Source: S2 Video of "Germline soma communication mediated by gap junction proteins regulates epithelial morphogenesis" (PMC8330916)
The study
The authors use Drosophila egg chambers, in which germline cells, including nurse cells, are enclosed by a layer of somatic follicle cells. They ask how anterior follicle cells change from cuboidal to flat (squamous) during oogenesis, and what the gap junction proteins Innexin2 and Innexin4 (Zpg) do in this, using genetics, staining and live calcium imaging.

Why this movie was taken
It is live imaging of the control genotype (c306-Gal4/UAS-dicer2; UAS-GCaMP6; T331-Gal4), with no gap junction gene knocked down. T331-Gal4 drives the calcium sensor GCaMP6 in the nurse cells and c306-Gal4 drives it in the anterior follicle cells. Green is GCaMP6, brighter when free calcium rises; grey is the transmitted-light (Nomarski) image. Single panel, confocal, 512 x 512 pixels, 108 frames. The methods give intervals of 5 s or 7 s for calcium recordings; which applies here is unclear. The caption mentions a time stamp, but none is visible in the first and last frames. Scale bar 50 µm.

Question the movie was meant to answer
Does calcium signal change over time in nurse cells and in follicle cells, and is there any relation between the two?

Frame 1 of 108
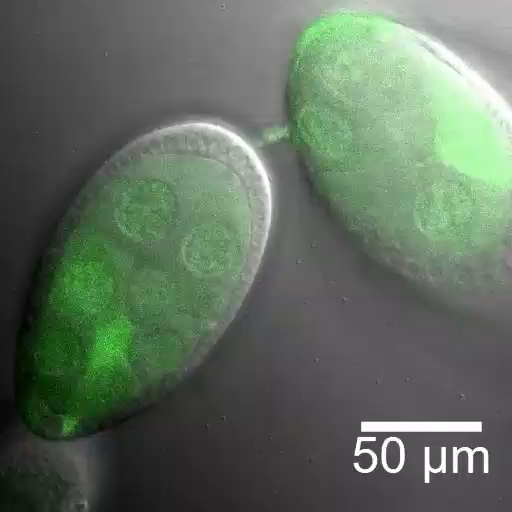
This is part of an ovariole, a string of egg chambers that mature as they move away from the germarium. The order of sizes and the stalk suggest that the middle chamber's anterior faces its small, dim neighbour, while its opposite, posterior end connects to the larger, older chamber. In each chamber, 15 polyploid nurse cells supply the oocyte through ring canals, and a somatic follicle epithelium encloses them. In other work, germline Zpg and somatic Inx2 form gap junctions across the soma-germline boundary, a possible route for ions and small messengers such as IP3. Anterior follicle cells later flatten over the nurse cells; the recording asks whether calcium varies in the two tissues and whether the changes are related.

The middle chamber is about 150 µm long, probably around stage 8, with a tall follicle layer still visible around its posterior. Large granular nuclei mark the nurse cells. GCaMP6 is uneven among them: two anterior patches, probably individual nurse cells or parts of them, outshine the posterior ones, and a small spot at the anterior tip probably marks follicle cells near the pole. In the older chamber one germline region is far brighter than its neighbours, and the anterior rim is also bright. These differences could reflect calcium or merely uneven sensor expression; only changes over time can separate them.

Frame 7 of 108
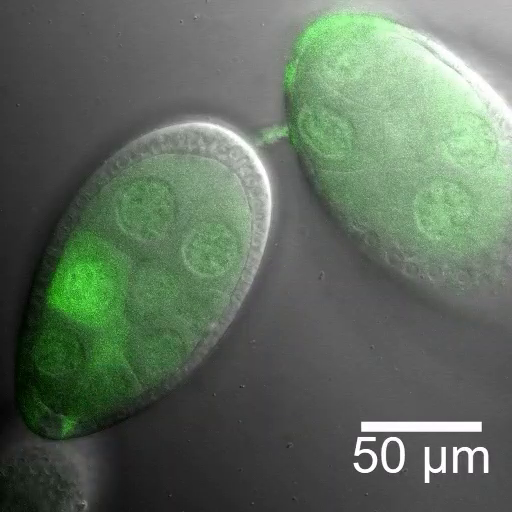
Individual nurse cells are firing separate calcium transients, so the uneven GCaMP6 in the first frame was at least partly calcium, not just uneven expression. In the middle chamber, one anterior nurse cell dims at first, recovers slightly, then brightens abruptly within the last frame interval (5 or 7 s), including over its nucleus. Its bright neighbour fades gradually over the same period. In the older chamber, the very bright nurse cell falls to near its neighbours' level by about frame 5, leaving its nucleus visible.

Such a sharp rise and slower fall would fit release from the ER or entry from outside, then pumping back, but the movie cannot identify the source. Ring canals join these cells, yet the surge stays largely within one, probably because buffering and uptake limit calcium spread.

A small patch on the older chamber's anterior rim, probably a follicle cell, brightens around frames 6–7. The middle chamber's tip spot barely changes, so no soma-germline relation is evident yet.

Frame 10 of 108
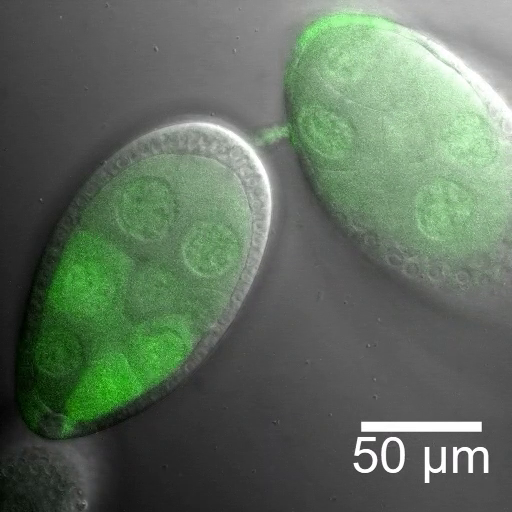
Calcium transients now follow one another in separate nurse cells of the middle chamber. In the cell that had just surged, the GCaMP6 signal was strongest over the nucleus and outer side; one frame later it fills the cell to its polygonal borders, then falls over the next two. The signal probably spread across the cytoplasm before pumps cleared it.

As that cell recovers, a nurse cell reaching toward the anterior pole brightens moderately, then strongly a frame later, when its posterior neighbour also fires, mainly around the nucleus and along its outer side. This one-frame (5 or 7 s) lag could mean that calcium or IP3 passes through a ring canal or gap junctions, but two independent events would look the same. The nurse cell beside the pole stays dim, so activity is not spreading to every neighbour.

The older chamber's follicle patch fades within about three frames, a brief transient of its own. The middle chamber's tip spot does not rise with the adjacent nurse cell and ends slightly dimmer, so soma-germline coupling remains undemonstrated.

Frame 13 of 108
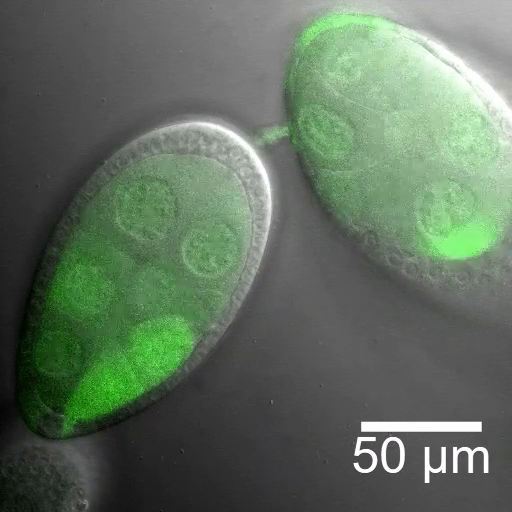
A nurse cell in the older chamber has just started a new calcium transient, caught before it filled the cell. Within the last frame interval, GCaMP6 flares in a lens-shaped region between the nucleus and the follicle layer, while most of the nucleus and the inner cytoplasm stay at baseline. Calcium therefore seems to rise first near the cell's outer side, probably through local ER release or entry across the membrane facing the follicle cells. The adjacent follicle cells show no matching rise, but they may lie outside the c306 domain and carry little sensor, so their silence is weak evidence against soma-germline signalling.

In the middle chamber, the transient in the posterior neighbour spreads from around its nucleus to the whole cell. Both paired cells remain high for three intervals, while the first cell to surge keeps dimming. The cell beside the pole stays dim and the tip spot barely changes, so activity remains confined to particular cells.

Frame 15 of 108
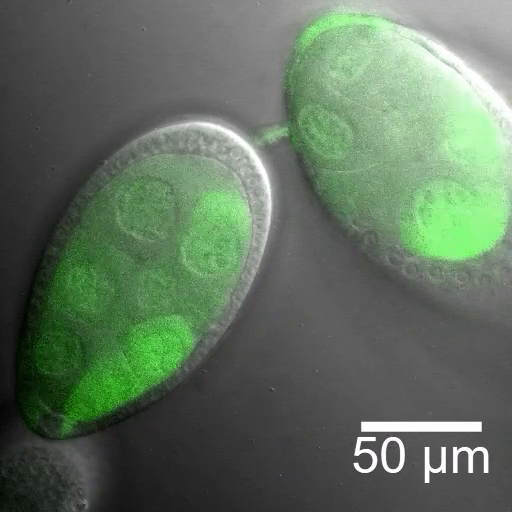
Calcium is sweeping through single nurse cells as a slow wave that starts at one side. In the older chamber, the rise that began beneath the follicle layer advances inward over two frames, engulfing most of the nucleus while its far side lags. The front covers roughly 12 µm in 10–14 s, or about 1 µm/s. That is compatible with calcium-induced release from the ER passed from site to site, or with buffered diffusion from a sustained source.

A posterior nurse cell in the middle chamber also starts on one side, but a different one: signal first fills the cytoplasm posterior to its nucleus, toward the nucleus-free wedge at the posterior pole that is probably the oocyte, while the strip facing the lateral follicle cells hardly changes. One frame later it spreads over the nucleus. Local initiation is therefore common to both cells, but the follicle-facing side is not its only site; in this second cell a ring canal or another germline contact could lie near the start.

The firing cell's neighbour in the older chamber lights up abruptly at frame 15, two frames behind; passage through a ring canal is possible, but coincidence remains so too. Meanwhile the middle chamber's anterior pair begins to fade, and the labelled follicle rim and tip spot show no matching rise.

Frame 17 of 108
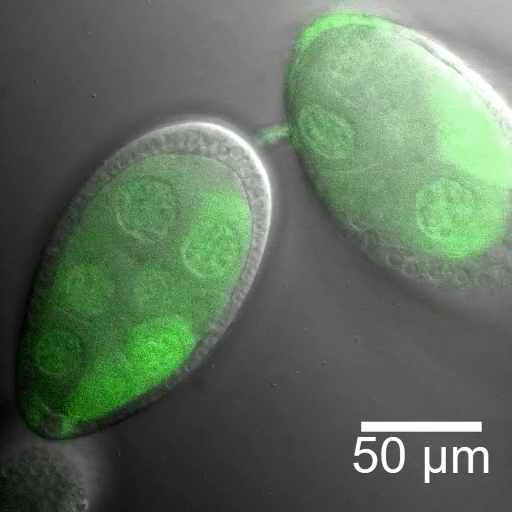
The older chamber's two active nurse cells are now in opposite phases: the first clears its calcium while its neighbour completes its own rise. In the first cell, GCaMP6 drops markedly within two intervals (10–14 s), mainly on the inner side and in the nucleus. The strongest residue lies beneath the follicle layer, where the transient began, so release or entry there may be outlasting it elsewhere, or calcium simply peaked highest there and takes longer to pump away.

The neighbour brightens up to a sharp boundary and overtakes the first cell as that one falls. Passive equalisation through a ring canal would not easily do this; the neighbour probably releases or admits its own calcium, perhaps triggered by the first cell.

In the middle chamber, the posterior nurse cell starts to lose signal from the posterior cytoplasm where its rise began, while its nucleus climbs a little further and stays bright, so calcium or calcium-bound sensor is probably leaving the nucleus more slowly. The more posterior cell of the anterior pair stays high while its partner dims, so their recoveries are not locked together. The older chamber's labelled anterior follicle rim and the middle chamber's tip spot barely change.

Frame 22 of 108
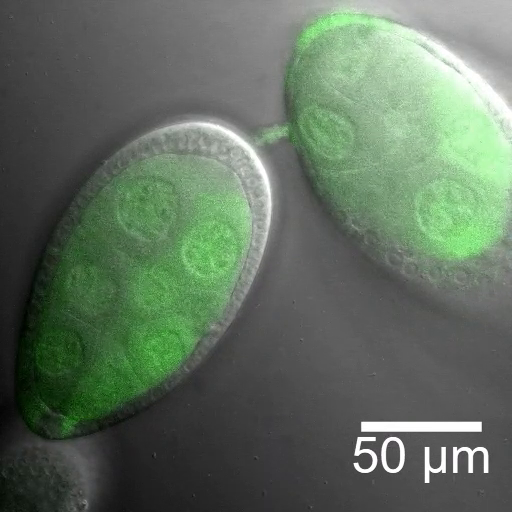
The nurse cells are now mainly clearing calcium, and no new abrupt transient starts. In the middle chamber, the more posterior cell of the anterior pair stays high for about two more intervals, then drops steadily until its nucleus and cytoplasm are close to its neighbours' level. Its partner at the pole fades more gradually. In the older chamber, the second cell to fire holds its plateau until about frame 20, then dims enough to reveal its nucleus, while the first cell still keeps a bright crescent beneath the follicle layer.

These cells rise within one or two frames but recover over tens of seconds, which fits rapid release or entry followed by slower pumping into the ER or out of the cell. A central nurse cell in the middle chamber brightens slightly as the pair falls; calcium or IP3 passing through ring canals could do this, but so could weak activity of its own.

The labelled anterior follicle rim and tip spot stay nearly steady throughout, so they do not follow the nurse cells' recovery.

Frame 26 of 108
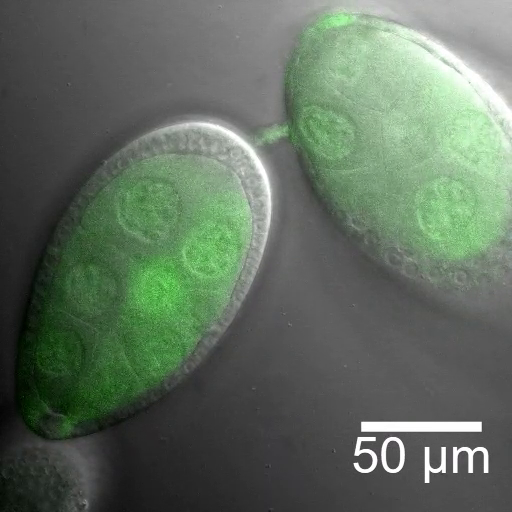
A central nurse cell in the middle chamber is now building a calcium transient of its own, and its weak brightening noted earlier was probably the start of this. GCaMP6 climbs at nearly every frame and is strongest in and around its nucleus, while the cell on its anterior side dims and its posterior neighbour falls more slightly. By frame 26 it outshines both, so passive inflow through ring canals cannot explain the level reached; it probably releases or admits calcium itself, perhaps primed by IP3 or calcium from a neighbour. Its rise takes about 20–28 s, slower than the earlier surges, and shows no visible start at the follicle-facing side, although the wave could have entered from another focal plane.

In the older chamber, both nurse cells keep clearing calcium and the crescent beneath the follicle layer shrinks. The labelled anterior rim now switches down: both arms of the bright arc lose half or more of their signal over frames 23–26, leaving one bright follicle patch in the middle, about 50 µm from the stalk. Several follicle cells therefore end a long high-calcium state almost together, as coupled cells might. The nurse cell directly beneath barely changes, although the decline overlaps with recovery in the two active nurse cells farther off. The middle chamber's tip spot also fades, so its labelled cells may be losing calcium too, unless they are leaving focus.

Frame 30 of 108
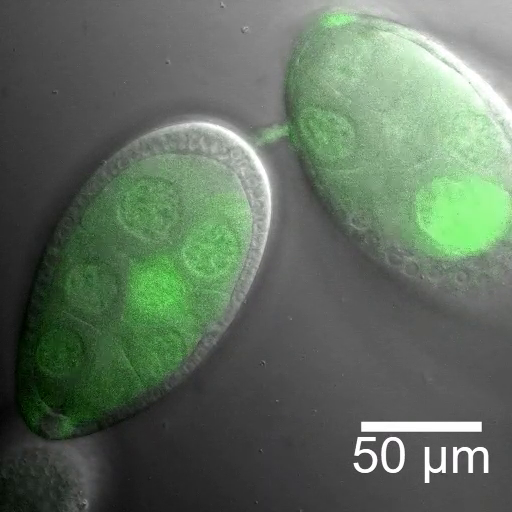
A nurse cell deep in the older chamber, next to its outer follicle layer, has just discharged the strongest calcium surge of this stretch. It was dimming until frame 28, lifts only faintly on its outer and posterior side at frame 29, then nearly saturates GCaMP6 within one interval (5 or 7 s), nucleus included. Only the inner rim of its nucleus and the cytoplasm beyond lag behind, so the front probably swept inward from that side. Crossing almost 40 µm in one or two intervals would need about 3–8 µm/s. That is faster than the earlier wave and favours regenerative ER release over simple diffusion, unless calcium rose at several sites or entered from outside the focal plane.

Its nurse-cell neighbours do not rise, so no preceding neighbour surge explains the firing. It is also the cell that fired at frame 13, so nurse cells can discharge again within about 1.5–2 minutes. In the middle chamber, the central nurse cell has reached a plateau that extends toward its borders, while its posterior neighbour keeps dimming. The older chamber's follicle patch and the middle chamber's tip spot show no matching rise.

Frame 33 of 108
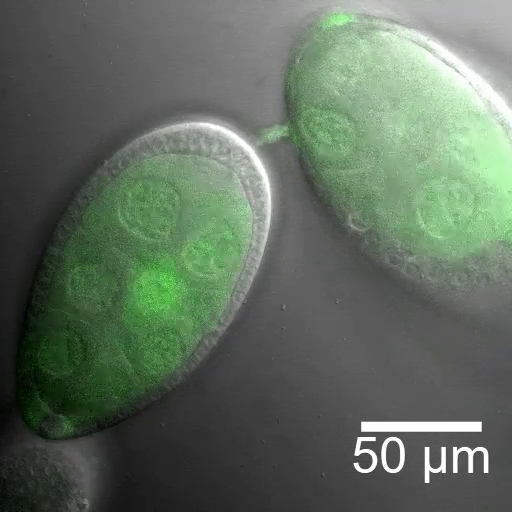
The surging nurse cell in the older chamber clears its calcium unusually fast, just as a neighbour starts its own transient. GCaMP6 begins to fall in the nucleus around frames 31–32. By frame 32 the nuclear outline is back while the outer side stays bright, and at frame 33 most of the cell is near baseline. This takes about 15–21 s, quicker than earlier recoveries, so a very large surge does not mean a long one; release or entry probably shut off abruptly while pumps ran hard.

From frame 32 signal enters the neighbour on its posterior side, where that cell runs out of view, and by frame 33 it reaches the nucleus. The wave therefore started at or beyond the edge of the field, and its origin cannot be assigned to the follicle-facing side. This lag of about two to three frames after the first cell fits a trigger passing through a ring canal, but also independent firing; some of the residual glow may belong to the first cell.

In the middle chamber, the central nurse cell stays high around its nucleus but has begun a slow decline, and the cells beside it dim slightly. The older chamber's follicle patch remains steady, so no follicle response accompanies this sequence.

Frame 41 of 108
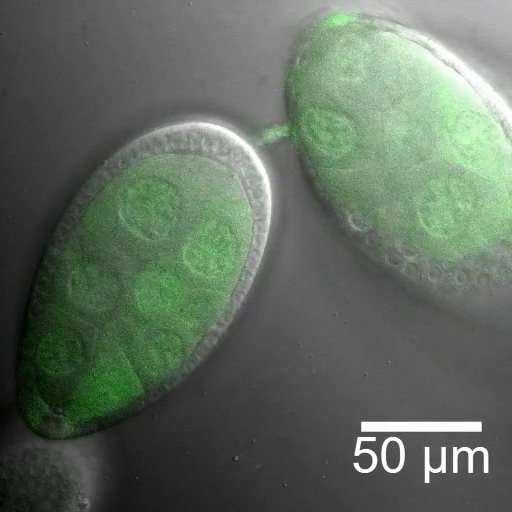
Transients have passed to new nurse cells in both chambers while earlier ones clear. In the older chamber, the rise that came in from the posterior edge of view fills the nurse cell by frames 36–37, stopping at sharp borders with its neighbours. GCaMP6 then falls from about frame 38, revealing the nucleus by frame 41 while the posterior side where it entered stays brighter.

In the middle chamber, the central nurse cell declines gradually from its plateau, mirroring its slow rise. A nurse cell reaching toward the pole brightens weakly by frame 38 and strongly by frames 40–41, up to a straight border with its posterior neighbour. This is the cell that fired near frame 9, about 2.5–3.5 minutes earlier, so nurse cells may fire repeatedly. The posterior neighbour, which joined it within one frame then, has not risen at all three frames into this rise, so any trigger passing between them does not act with a fixed short delay.

The older chamber's follicle patch stays steady, and no tip signal rises with the nurse cell beside it.

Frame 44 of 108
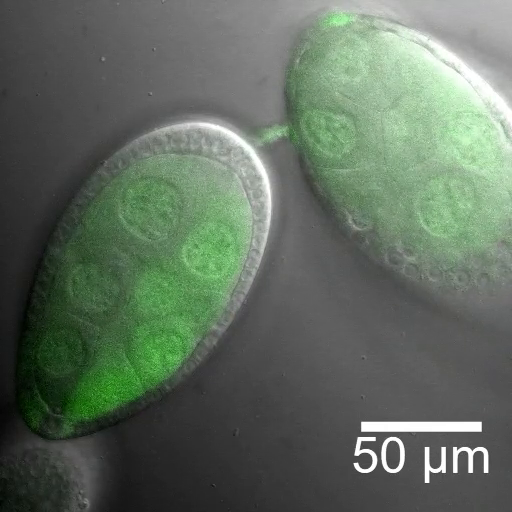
The anterior pair of nurse cells in the middle chamber is firing together again, in the same order as around frames 9–10. The cell reaching toward the pole keeps rising through frame 44. Its posterior neighbour lifts weakly around its nucleus at frame 42, then climbs steeply over the next two frames, though it has not yet reached its earlier level. A second ordered firing about 3–4 minutes after the first makes coincidence less likely and favours a trigger such as IP3 or calcium passing between them. The neighbour now starts about four frames (20–28 s) behind instead of one, however, and a shared outside stimulus remains possible. The membrane between them still separates two unequal signals, so each probably amplifies its own.

A more posterior nurse cell brightens modestly around its nucleus, while the cell beside the pole stays dim, so spread remains selective.

In the older chamber, the last cell to fire keeps clearing calcium on its posterior side. Neither the tip spot nor the older chamber's follicle patch rises with the pair.

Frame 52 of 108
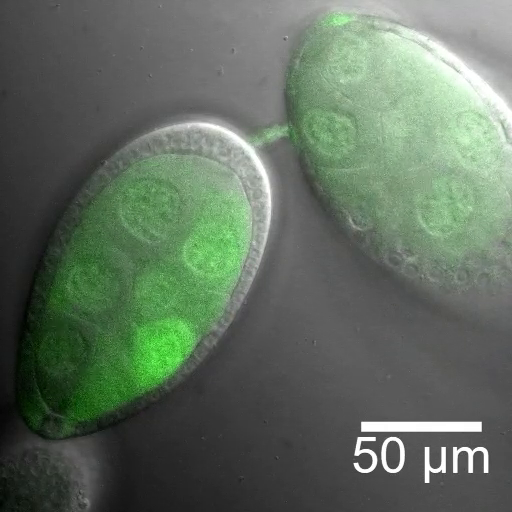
The posterior member of the middle chamber's anterior pair now fires at full strength, while its partner toward the pole clears calcium. After its steep start, GCaMP6 keeps climbing around its nucleus through frames 45–49, then by frames 51–52 fills the cell to sharp borders, overtaking the level of its first episode. Measured at half-rise, it trails the partner by about five frames (25–35 s), against less than one frame in the first episode. The order repeats but the lag does not, which weakens the case for direct calcium passage and fits better with slow build-up of IP3 or calcium to a release threshold, or with independent firing.

A nurse cell farther posterior brightens gradually, nucleus included, as the central cell beside it dims. At frame 52 the nurse cell that fired first in this chamber, on the opposite flank, lights up again abruptly, most strongly between its nucleus and the follicle layer, an outer-side start.

The older chamber's nurse cells stay near baseline. Neither the tip spot nor the older chamber's follicle patch brightens with the surge, so follicle cells still show no coupled response.

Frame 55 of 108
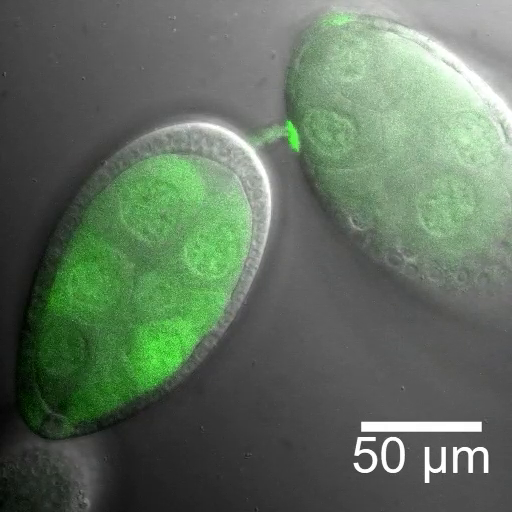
A somatic cell at the older chamber's anterior end has just fired a strong calcium transient, the clearest follicle-side event so far. GCaMP6 flares within one interval at frame 55 in a narrow cell or cell group exactly where the stalk joins the chamber. These may be anterior follicle cells or the last stalk cells; polar cells are less likely, because earlier follicle-cell imaging saw waves start in one or two follicle cells but never in polar cells (PMC5256874). The nurse cell beneath stays at baseline and the labelled stalk does not brighten, so nothing visible triggers it or follows yet. The bright follicle patch about 50 µm away along the rim stays quiet.

In the middle chamber, the outer-side start seen at frame 52 spreads over that cell's nucleus within about three frames. At frame 55 a posterior nurse cell also fires, strongest in its posterior cytoplasm, and a wedge beside the anterior pair brightens beneath the follicle layer. Their timing matches the somatic flare, but with a silent stalk between, coincidence is likelier than transmission. The pair's bright cell begins clearing calcium.

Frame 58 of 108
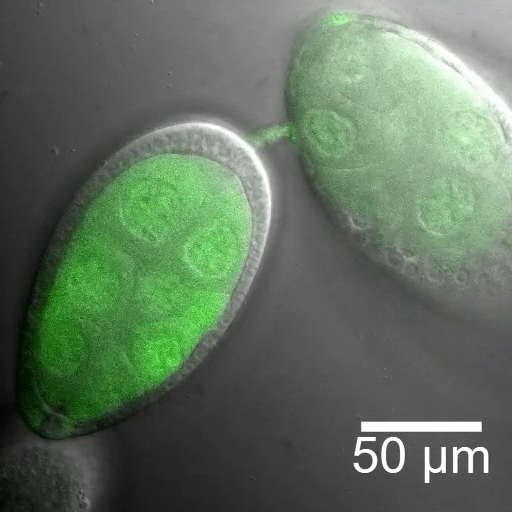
The nurse cell beside the middle chamber's anterior pole, quiet through both earlier episodes, now fires. In its posterior neighbour, the surge is strong by frame 55 where that cell's outer side meets it. The silent cell lifts slightly at frames 56–57, and by frame 58 its nucleus and outer cytoplasm are clearly brighter while the neighbour is still at its height. This sequence fits a trigger such as calcium or IP3 crossing between them, though independent firing remains possible.

The pair's bright cell keeps clearing calcium, exposing its nucleus, while the wedge beside it fills along the follicle layer. The posterior nurse cell's signal loses its sharp edge as the dim, nucleus-free wedge at the posterior pole, probably the oocyte, begins to rise smoothly. With no front of its own, this slow filling would fit calcium leaking in through a ring canal better than a separate discharge, although weak release in the oocyte or out-of-focus light would look similar.

The older chamber's somatic flare stays high through frame 57, then collapses within one interval to a speck. The stalk looks only marginally brighter as it ends, and the nurse cell beneath stays at baseline, so this strong somatic transient evokes no visible germline response.

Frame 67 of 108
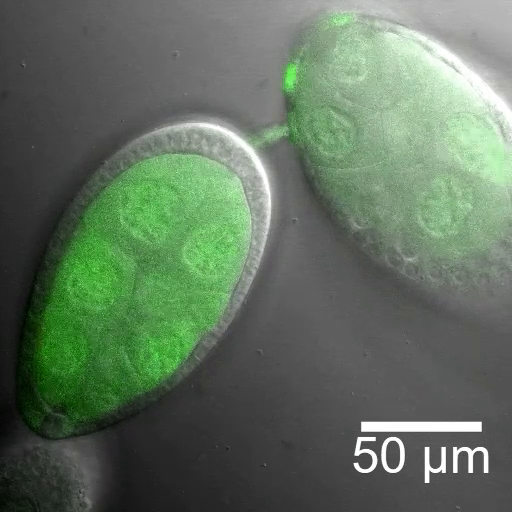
The nurse cell beside the middle chamber's pole completes the transient that began at frame 58. GCaMP6 fills it by frame 61 up to a sharp border with its posterior neighbour, stays high until about frame 64, then falls. The neighbour, which fired first, has barely recovered: it holds a plateau from frame 55 and edges up only slightly over frames 64–67. Its earlier surge faded within seconds of peaking, so the same cell can make a brief transient or a long one, probably depending on how long release or entry lasts. The anterior pair's wedge clears steadily, and the probable oocyte's slow rise peaks around frames 63–64.

In the older chamber, a local flare appears at frames 60–61 beside the border between two nurse cells and is gone by frames 62–63 without filling either. Another enters a nurse cell from its posterior side, at the edge of view, by frames 66–67.

A single anterior follicle cell, about 25 µm along the rim from the stalk, fires sharply at frame 65. It is the same spot that flashed at frame 6. One frame later the rim beside the stalk brightens weakly, consistent with the follicle-to-follicle spread seen in other recordings (PMC5256874). The outer cytoplasm of the nurse cell beneath lifts faintly too, but this is too small to call a response.

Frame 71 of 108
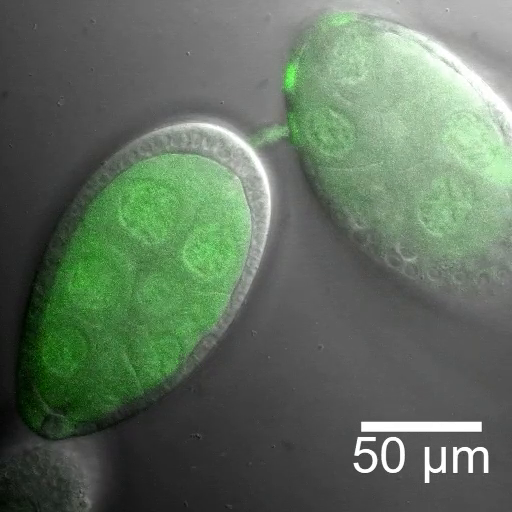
Nurse cells in the middle chamber are mainly recovering, and no new full germline transient starts. The posterior neighbour of the pole cell holds its long plateau until about frame 69, then begins to fall over two frames, some 17 frames (85–120 s) after it fired. The anterior pair's wedge keeps clearing calcium. The posterior nurse cells stay modestly bright, chiefly over their nuclei, but they too are declining.

In the older chamber, the posterior-side signal noted at frame 67 does not grow into a whole-cell wave. The nucleus stays distinct while a bright residue persists at the edge of view, so this looks like a local release or entry that failed to spread, or the margin of an event outside the field.

The anterior follicle cell that fired at frame 65 stays high for about six intervals (30–42 s), dimming only slightly by frame 71, so it outlasts the three-frame somatic flare. The rim beside the stalk keeps brightening as a separate strip, probably by weak spread between follicle cells. The nurse cell beneath that strip also drifts upward, in outer cytoplasm and nucleus, while the nurse cells next to it do not. The rise is small, about a tenth in the nucleus, but it follows the follicle events and would fit slow passage of a messenger across the soma-germline boundary; a shared stimulus would look the same.

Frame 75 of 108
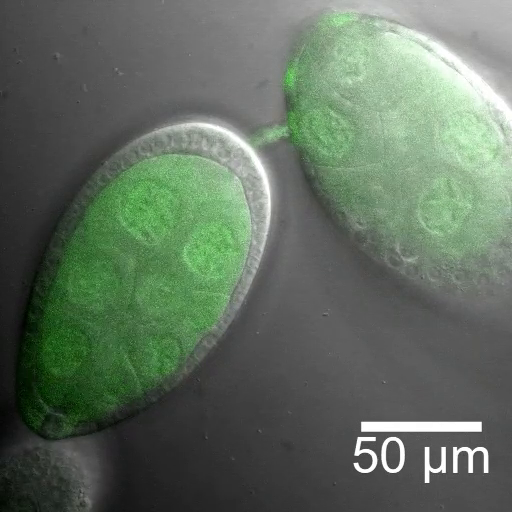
Most labelled cells are clearing calcium, and no nurse cell starts a full transient. In the middle chamber, the posterior neighbour of the pole cell loses most of its long plateau, and by frame 75 its nucleus and outer cytoplasm are close to the cells around it. The two posterior nurse cells decline more slowly, and their nuclei merely stand out more as the surrounding cytoplasm dims, so no new rise is under way there.

In the older chamber, the residue at the posterior edge of view disappears by frames 74–75 without ever invading the rest of its cell, which supports a local release or entry that stayed below the threshold for a wave.

The anterior follicle cell dims clearly over frames 73–75, about 40–70 s after it fired, but has not yet returned to baseline. The strip of rim beside the stalk and the nurse cell beneath it do not follow this decline: both hold their slightly raised level. If the follicle cell did start their rise, it is not needed moment by moment to sustain it, as a slowly cleared messenger such as IP3 might allow; they could equally be rising on their own.

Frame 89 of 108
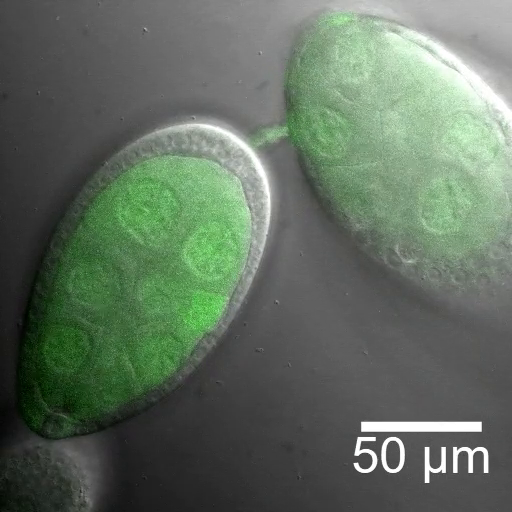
Two nurse cells fire new transients, one in each chamber, and one of them rises and falls together with a follicle cell. In the older chamber, the nurse cell beside the stalk, which had been creeping upward since about frame 66, surges from frame 80, most strongly on its outer side. It fills across its nucleus by frame 82 and is near baseline by frames 85–87. The anterior follicle cell that fired at frame 65 had almost gone dark by frame 78; it brightens again as a separate spot over frames 79–82, peaks with the nurse cell and drops with it at frame 83. Part of the spot may be light spread from the nurse cell, but it remains distinct from it.

This is the closest soma-germline match so far. A follicle transient, a raised strip of rim, a slow nurse-cell rise and then a joint surge would fit calcium or IP3 passing through gap junctions, perhaps in both directions. The joint peak falls within one frame, so it gives no direction, and one episode could be chance.

In the middle chamber, the wedge-shaped cell beneath the follicle layer that fired around frame 55 lights up again at frame 78, with a straight border against its posterior neighbour. It is still bright at frame 89, at least 55–77 s later, so release or entry probably continues, while nearby nurse cells lift only slightly.

